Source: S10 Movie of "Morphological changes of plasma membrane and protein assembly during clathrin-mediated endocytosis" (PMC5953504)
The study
The authors use high-speed atomic force microscopy (AFM), in other experiments combined with confocal fluorescence, to image the surface of living COS-7 cells (monkey kidney, fibroblast-like) at 28 °C, and follow membrane shape during clathrin-mediated endocytosis.

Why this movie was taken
It is part of the RNA interference test of dynamin 2, a protein known to act at the neck of endocytic pits. Two panels: left, a cell given control siRNA against luciferase ("si-control"); right, a cell given siRNA against dynamin 2 ("si-DNM2"). There is no fluorescent marker; the grey images are AFM topography, presumably brighter where higher. Elsewhere in the study, membrane invaginations 150-400 nm wide that overlapped clathrin were identified as clathrin-coated pits, and 80-120 nm ones with caveolin1 as caveolae. Short horizontal streaks can come from the tip skipping along scan lines. One image every 10 s; each panel is 6.0 × 4.5 µm; no clock or scale bar is visible in the frames supplied.

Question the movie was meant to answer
Does lowering dynamin 2 change the number, size, lifetime or behaviour of pits at the cell surface, compared with control?

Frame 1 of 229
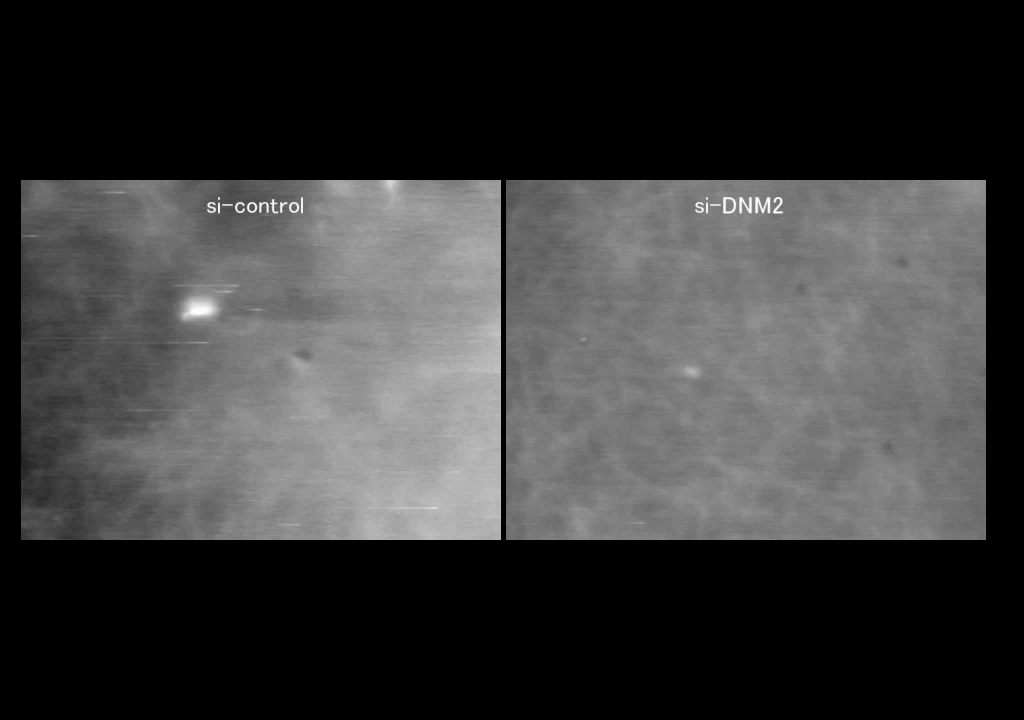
The dorsal plasma membrane of a living COS-7 cell is being felt from outside: a lipid bilayer lying on a cortical actin meshwork and dotted with sites of endocytosis. In clathrin-mediated endocytosis, adaptors and clathrin bend a membrane patch into a pit, actin helps drive it inward and close it, and the GTPase dynamin 2 assembles around the narrowing neck and cuts the vesicle free. From outside, a pit should appear as a hole that opens, persists for tens of seconds to minutes, then closes. If scission is limiting, depleting dynamin 2 should leave pits open longer and let them accumulate, although weaker initiation or failed maturation could also change their number and size.

At the start, the control cell has one clear depression, roughly 200 nm across with a raised edge, within the clathrin-pit range. The dynamin 2-depleted cell has about three small, shallow-looking ones, near 100-150 nm, which could be small clathrin pits or caveolae; without a marker, their identity is open. Its membrane also drapes over a faint mesh, probably cortical actin. Each cell bears a bump, much larger in the control, perhaps a small protrusion or an attached particle. One frame cannot give lifetimes, and so few pits cannot establish a difference.

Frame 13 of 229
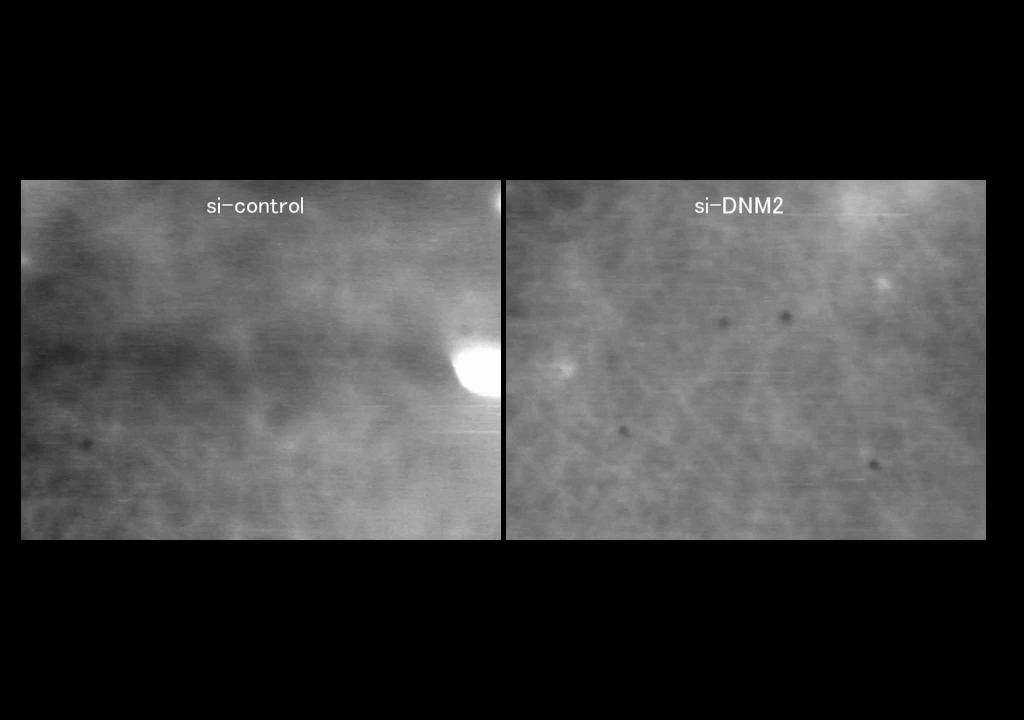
In the dynamin 2-depleted cell, pits form and mostly stay open. Two of the original three remain open for the 2 min covered here and look darker, so they have probably deepened. Two more open within the first minute and persist, making four, each about 150 nm across, at the clathrin/caveola border. Their common slow drift suggests the cortex or the whole sample is moving.

The depleted cell can still close pits, however. The third original pit gives way after about 100 s to a small mound, as if membrane, perhaps pushed by actin, rose over the opening. A depression around a tiny speck likewise appears and is replaced by a swelling. Residual dynamin 2, or closure without scission, could explain this; topography cannot show vesicle release.

The control's original pit closes within 10 s under a small raised fleck that is itself gone 10 s later, though its opening was not recorded. Three small depressions appear later, two of them beside the new protrusion. The cell's first bump collapses as another grows beyond 0.5 µm, perhaps a ruffle-like protrusion. Any lifetime difference remains tentative.

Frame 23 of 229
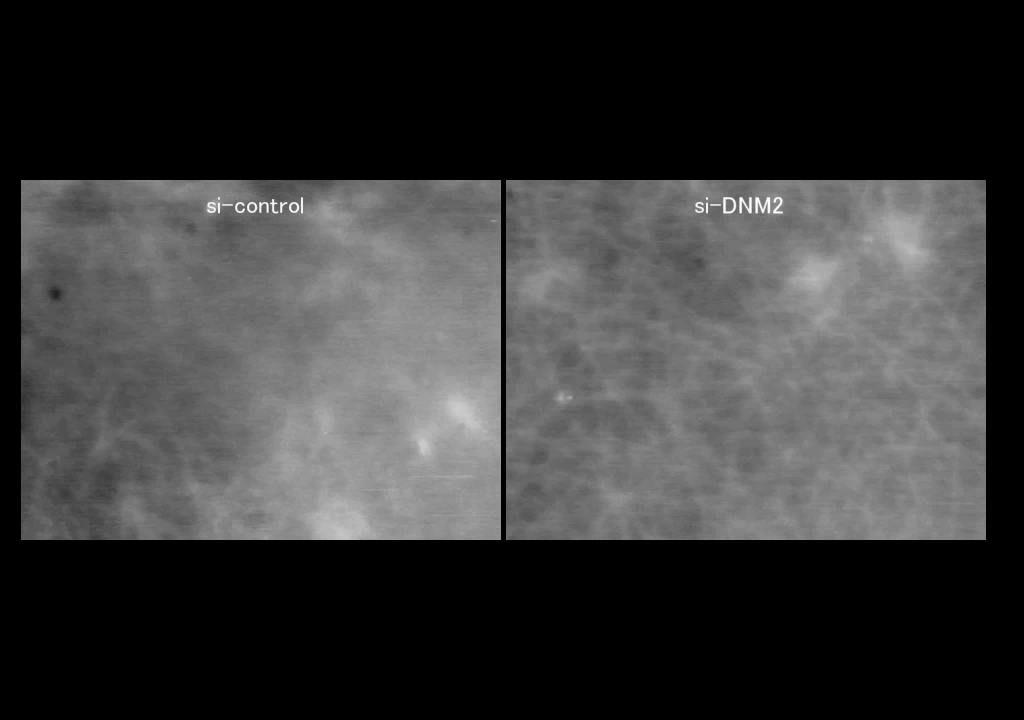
The dynamin 2-depleted cell now clears its pits: all four close within about 60 s, so the open phase was not a lasting arrest. Both lower pits and the right of the upper pair are lost in the first 30 s, and the last closes after 50-60 s. Two had been open since the start, so they lasted at least 2 min; the upper pair's left member, seen from opening to loss, lasted about 150 s. Residual dynamin, flattening without scission, or membrane covering the mouth could all explain the losses. One faint new pit starts in the last 20 s. Swellings rise and subside nearby, and the mesh is easier to see, probably cortical actin under closely draped membrane, though a change in tip contact could also sharpen it.

In the control, the small pit gives way by about 30 s to a raised fleck, consistent with a brief actin-driven membrane cap, after only about 40 s open. A new pit, roughly 160 nm wide, opens in the first 10 s, deepens over 20-30 s and is still open after about 90 s. The large protrusion collapses meanwhile, as a ruffle would. Pit closure therefore does not yet separate the cells.

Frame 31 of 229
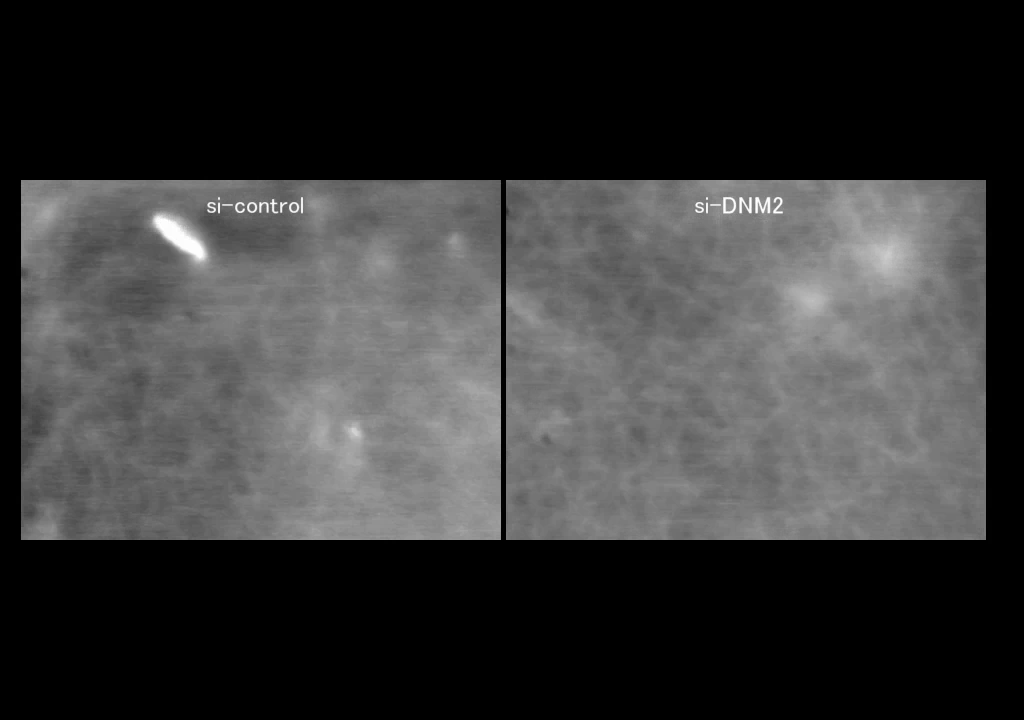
The control cell closes three pits by raising membrane at the mouth. The pit seen opening earlier is replaced by a small mound about 30 s into this interval, after about 2 min open, and the mound subsides over the next 20-40 s. Two others vanish under similar flecks in the last 10 s, each after about 60-70 s open. This fits actin polymerising at late pits and pushing a transient membrane cap, though topography shows neither actin nor scission. In other COS-7 cells, about 70% of pits close under a one-sided bulge that needs Arp2/3 and N-WASP (PMC10393992). At a fourth depression, the raised membrane instead grows over about 50 s into a rod some 0.8 µm long, probably a small actin-filled protrusion or ruffle.

The dynamin 2-depleted cell can also raise a cap-like mound: its speck swells, then fades over about 50 s, and a small depression beside it stays open. Its faint upper pit deepens, persists for about 90 s from first appearance and then disappears within 10 s without a visible mound. Capping therefore looks more regular in the control, but the sample is small.

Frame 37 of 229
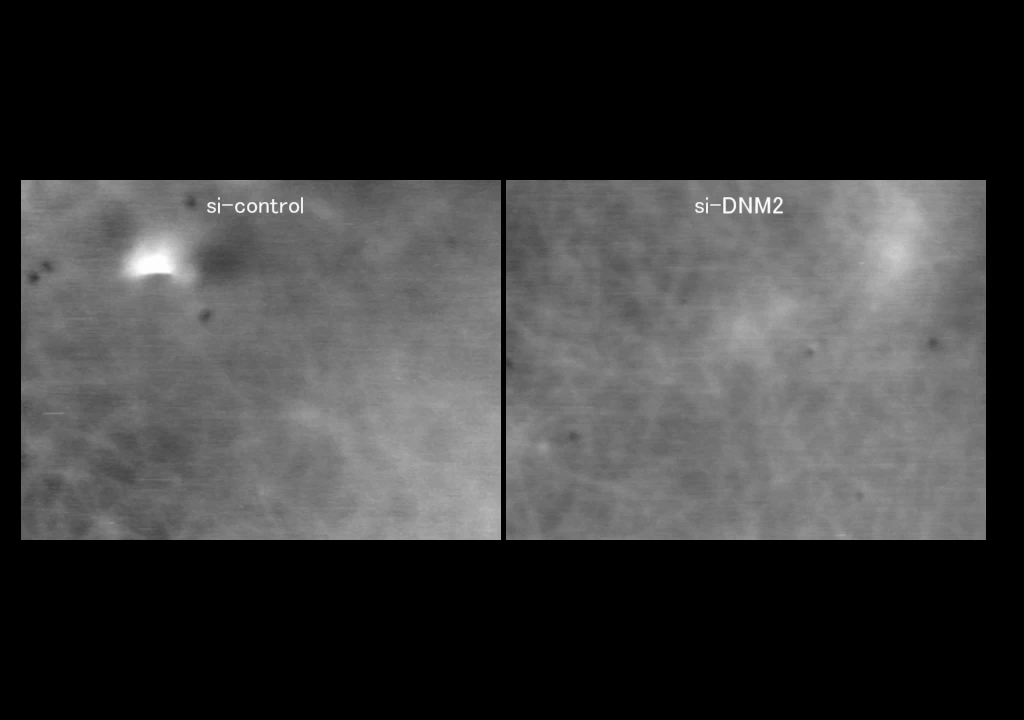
Both cells have started a new round of pit formation. In the control, the caps left from the last closures flatten within about 20 s. A pit about 150 nm wide then opens beside the rod, deepens over 10-20 s and is still open after 50 s. Another opens near the rod's far side, and a pair appears at the left margin, though drift may have carried one of these into view. The rod shortens and broadens into a mound, as a folding ruffle would.

The dynamin 2-depleted cell opens several pits too, mostly smaller (about 100-150 nm), some perhaps caveolae. Its lower-left pit, the depression that had flanked the speck, has been open for about 110 s when it gives way to a small mound, while a new pit opens about 0.4 µm away. This capped closure weakens my suggestion that capping is more regular in the control. Initiation and closure evidently continue in this cell, perhaps with residual dynamin 2. The new pits' lifetimes will be more telling than this count.

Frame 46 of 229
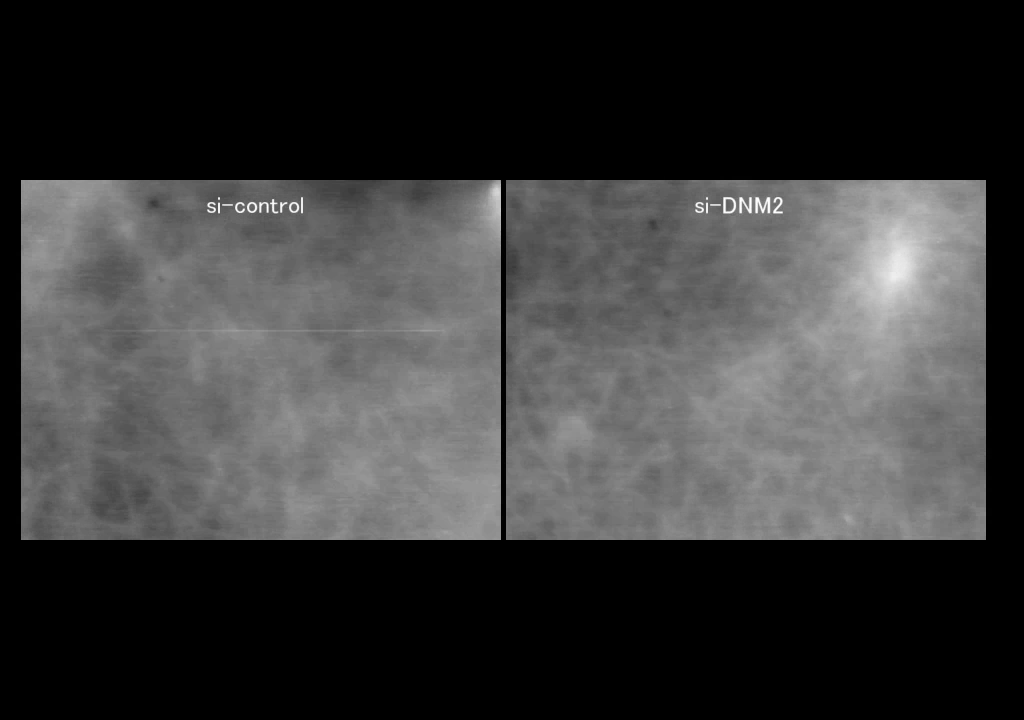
The control cell ends its round of pits almost in unison. The pair at the left margin, the pit beside the collapsing ruffle and a smaller one farther right all give way to raised membrane within the same 10 s, and these caps flatten over the next 20-30 s. The pit beside the ruffle was open for about 90 s. Such synchrony may be chance, or a shared burst of cortical actin or change in tension. One pit nearby outlasts them by about 20 s before it too is lost, after about 100 s open, and a new one opens some 0.5 µm away, so closure is not strictly cell-wide. The ruffle subsides to a low remnant while another protrusion rises at the edge.

The dynamin 2-depleted cell closes its pits one by one. The central pit, the small lower-right pit and the lower-left pit are followed by mounds, the last broad and low; the right-hand pit vanishes with no cap seen. The lower-left pit lasts about 90 s and the central and lower-right ones about 110-130 s, at or a little beyond the control's longest, so lifetimes overlap. Capping occurs in the cell treated to lower dynamin 2, which suggests that it does not depend strictly on full dynamin activity. A new pit opens elsewhere.

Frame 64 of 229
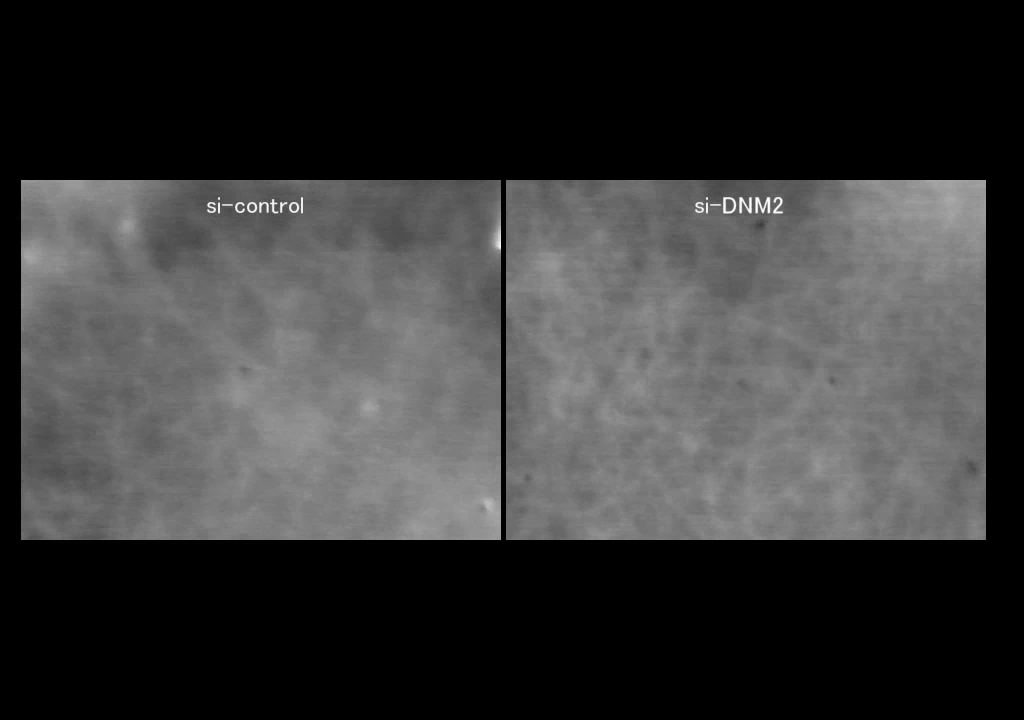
The control cell keeps turning pits over quickly. A lower-left pit is open for about 50-60 s, gains a raised edge, then gives way to a mound; another near the lower edge follows the same sequence, and a third, to the right, is replaced within about 30 s. Two more open side by side, last about 30-40 s and are both replaced by flecks at once. The first two caps flatten within a further 30 s, consistent with brief actin-driven membrane swelling. Another pit disappears with no cap seen, so a short cap may be missed or absent.

The dynamin 2-depleted cell instead falls quiet, then restarts. Its small central pit is capped, while its upper pit darkens, stays open for about 120 s and vanishes within 10 s with no cap, twice as long as the control's pits here and as slow scission would predict. Almost no pits follow for roughly a minute while the mesh stands out, then about five or six small ones open, mostly within the last 30 s. Low initiation, perhaps linked to cortical tension, could explain the lull, but so could chance. The tall bump shifts independently of the nearby pit before subsiding or leaving the field, as a soft protrusion might.

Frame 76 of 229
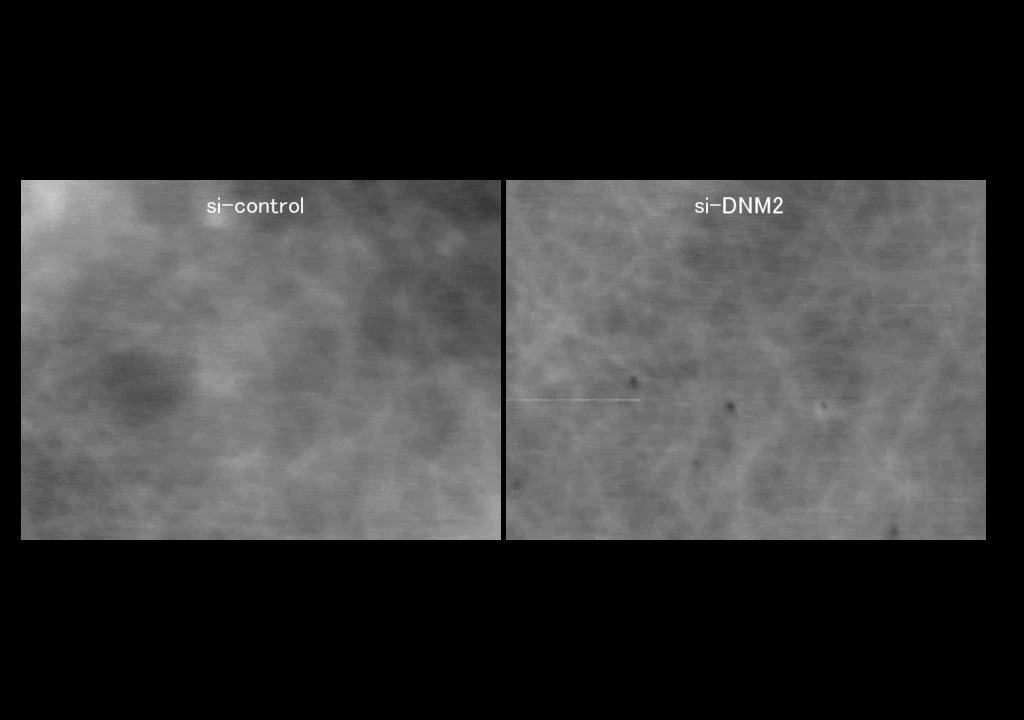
The dynamin 2-depleted cell again holds pits open longer than the control. Its left and central pits, drifting together, deepen and stay open for the full 2 min. The third in this row also lasts, and only now gains a raised edge, perhaps an early cap. Slow scission with little dynamin 2 would do this, but these narrow pits could also be stable caveolae. Turnover has not stopped: the upper pit is lost after about 100 s and the right-edge pit after about 140 s, counted from their opening, while a new one deepens near the lower edge and another starts below the row.

The control's central pit closes within about 40 s under a broad fleck. A second opens and is gone within 40 s; a third, near the first site, is gone in under a minute, leaving a slight swelling. Beside it the membrane sags over about 1 µm, too broad for a pit, perhaps where the cortex locally thins or relaxes. Its softer relief may hide small pits, so counts remain unsafe.

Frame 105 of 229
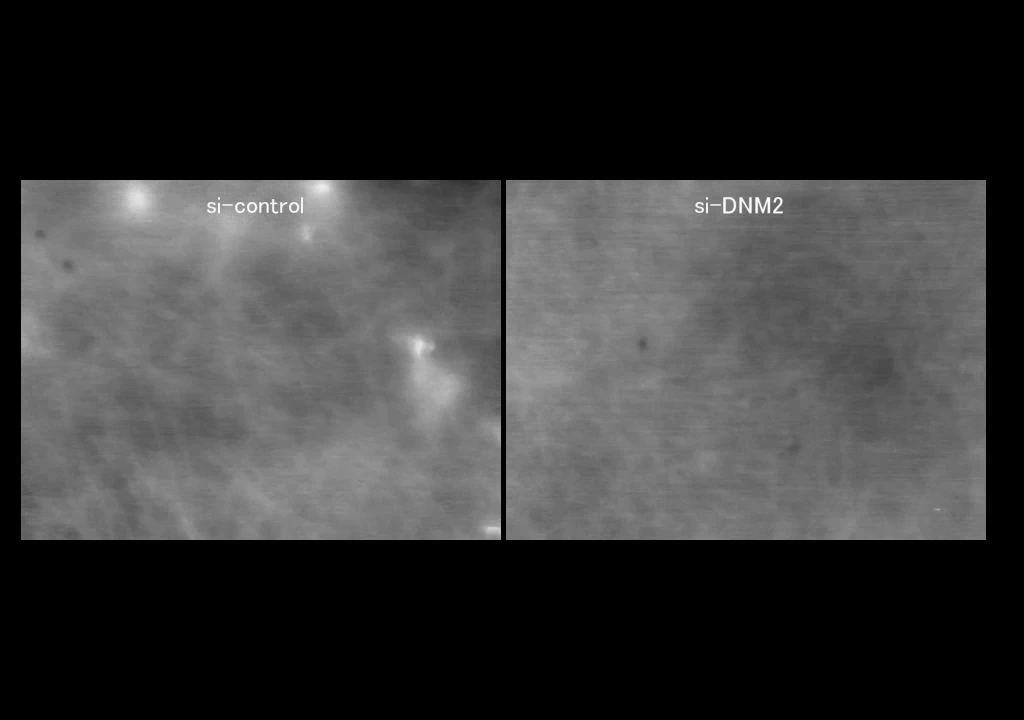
The dynamin 2-depleted cell gives up its long-held row of pits and then starts another set of slow ones. The row is lost within about 20 s: the rimmed pit becomes a mound that flattens in 20-30 s, and the other two, open for about 140-170 s, vanish without a cap. New pits then open and stay. One below the old row lasts about 130 s, one above about 120 s, and one at the upper left about 150 s. Of a close pair near the centre, one is lost after about 130 s and the other after about 170 s, abruptly, with a shallow dip reappearing beside its site 20-30 s later. Long holds with abrupt loss suggest slow but completed closure, perhaps with residual dynamin 2, though sudden flattening would look similar.

The control's pits are much briefer: about seven open at scattered sites and are lost within 20-50 s, most under a fleck, and two are open at the end. A protrusion enters from the edge, builds a curved crest about 1 µm long and slumps to a low mound within 50 s, as an actin ruffle would. Its earlier broad sag recovers within 50 s, but a wider one forms in the depleted cell, so such cortical relaxation probably isn't specific to either treatment.

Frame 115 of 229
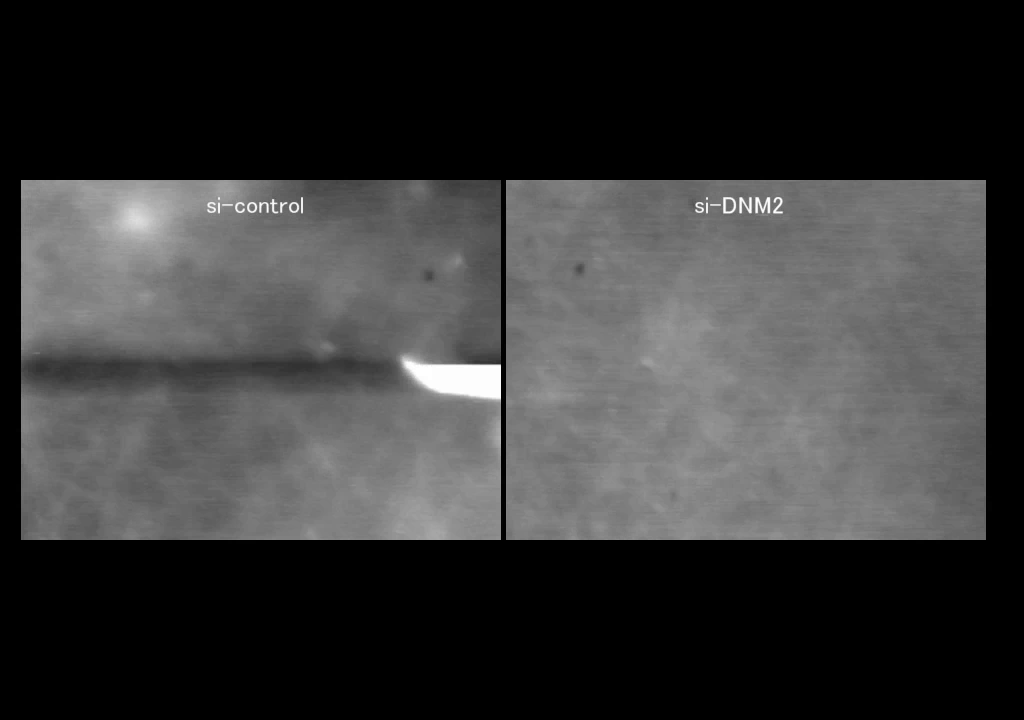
The control cell regrows a protrusion from one end of the slumped ruffle. The low mound sinks within about 30 s while its pointed end elongates from about 0.3 µm to more than 1.2 µm, running out of view. Renewed actin polymerisation could drive this, although an attached or folded strip of membrane being dragged by the tip is possible. The dark band level with it is probably a scan-line artefact of its height, not a furrow. Both upper-left pits are capped by flecks within 30 s, and these flatten over the next 20-40 s. A new pit deepens over about 50 s, with a fleck rising beside it.

The dynamin 2-depleted cell caps a pit just as readily: its central pit gives way to a mound about 50 s in, which largely subsides within 20-30 s. Its lower pit deepens, then is lost after at least 70 s without a visible cap. A third opens and persists about 70 s. Its broad sag also levels out. Capped closure thus still fails to separate the cells.

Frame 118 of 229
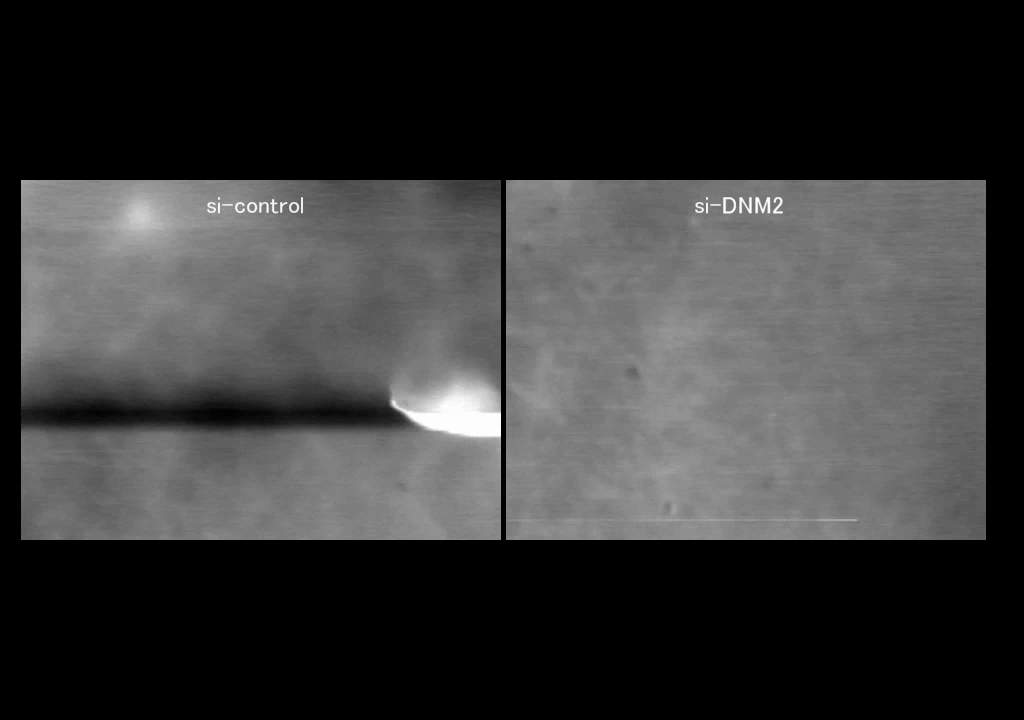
The control cell's protrusion swings about 0.5 µm across the surface within 30 s, while a rounded swelling abruptly rises along its flank. The nearby bump barely moves, so this is not whole-cell drift. A ruffle folding over as actin pushes up beside it would fit, but its straight-cut upper edge suggests the AFM tip is not tracking it faithfully and may be pushing it. The pit farther up shrinks and is gone within 20 s. Its neighbouring fleck flattened first, so no cap marks this closure, although the taller relief could hide a faint one. A small depression appears near the lower edge.

The dynamin 2-depleted cell also keeps turning pits over. Its upper-left pit narrows and closes by about 20 s, roughly 90 s after opening. Next to the fading cap of the earlier central pit, a new pit opens, perhaps reusing an endocytic site or reopening the old mouth. The lowest pit deepens and gains a raised edge. Closure therefore still proceeds in both cells.

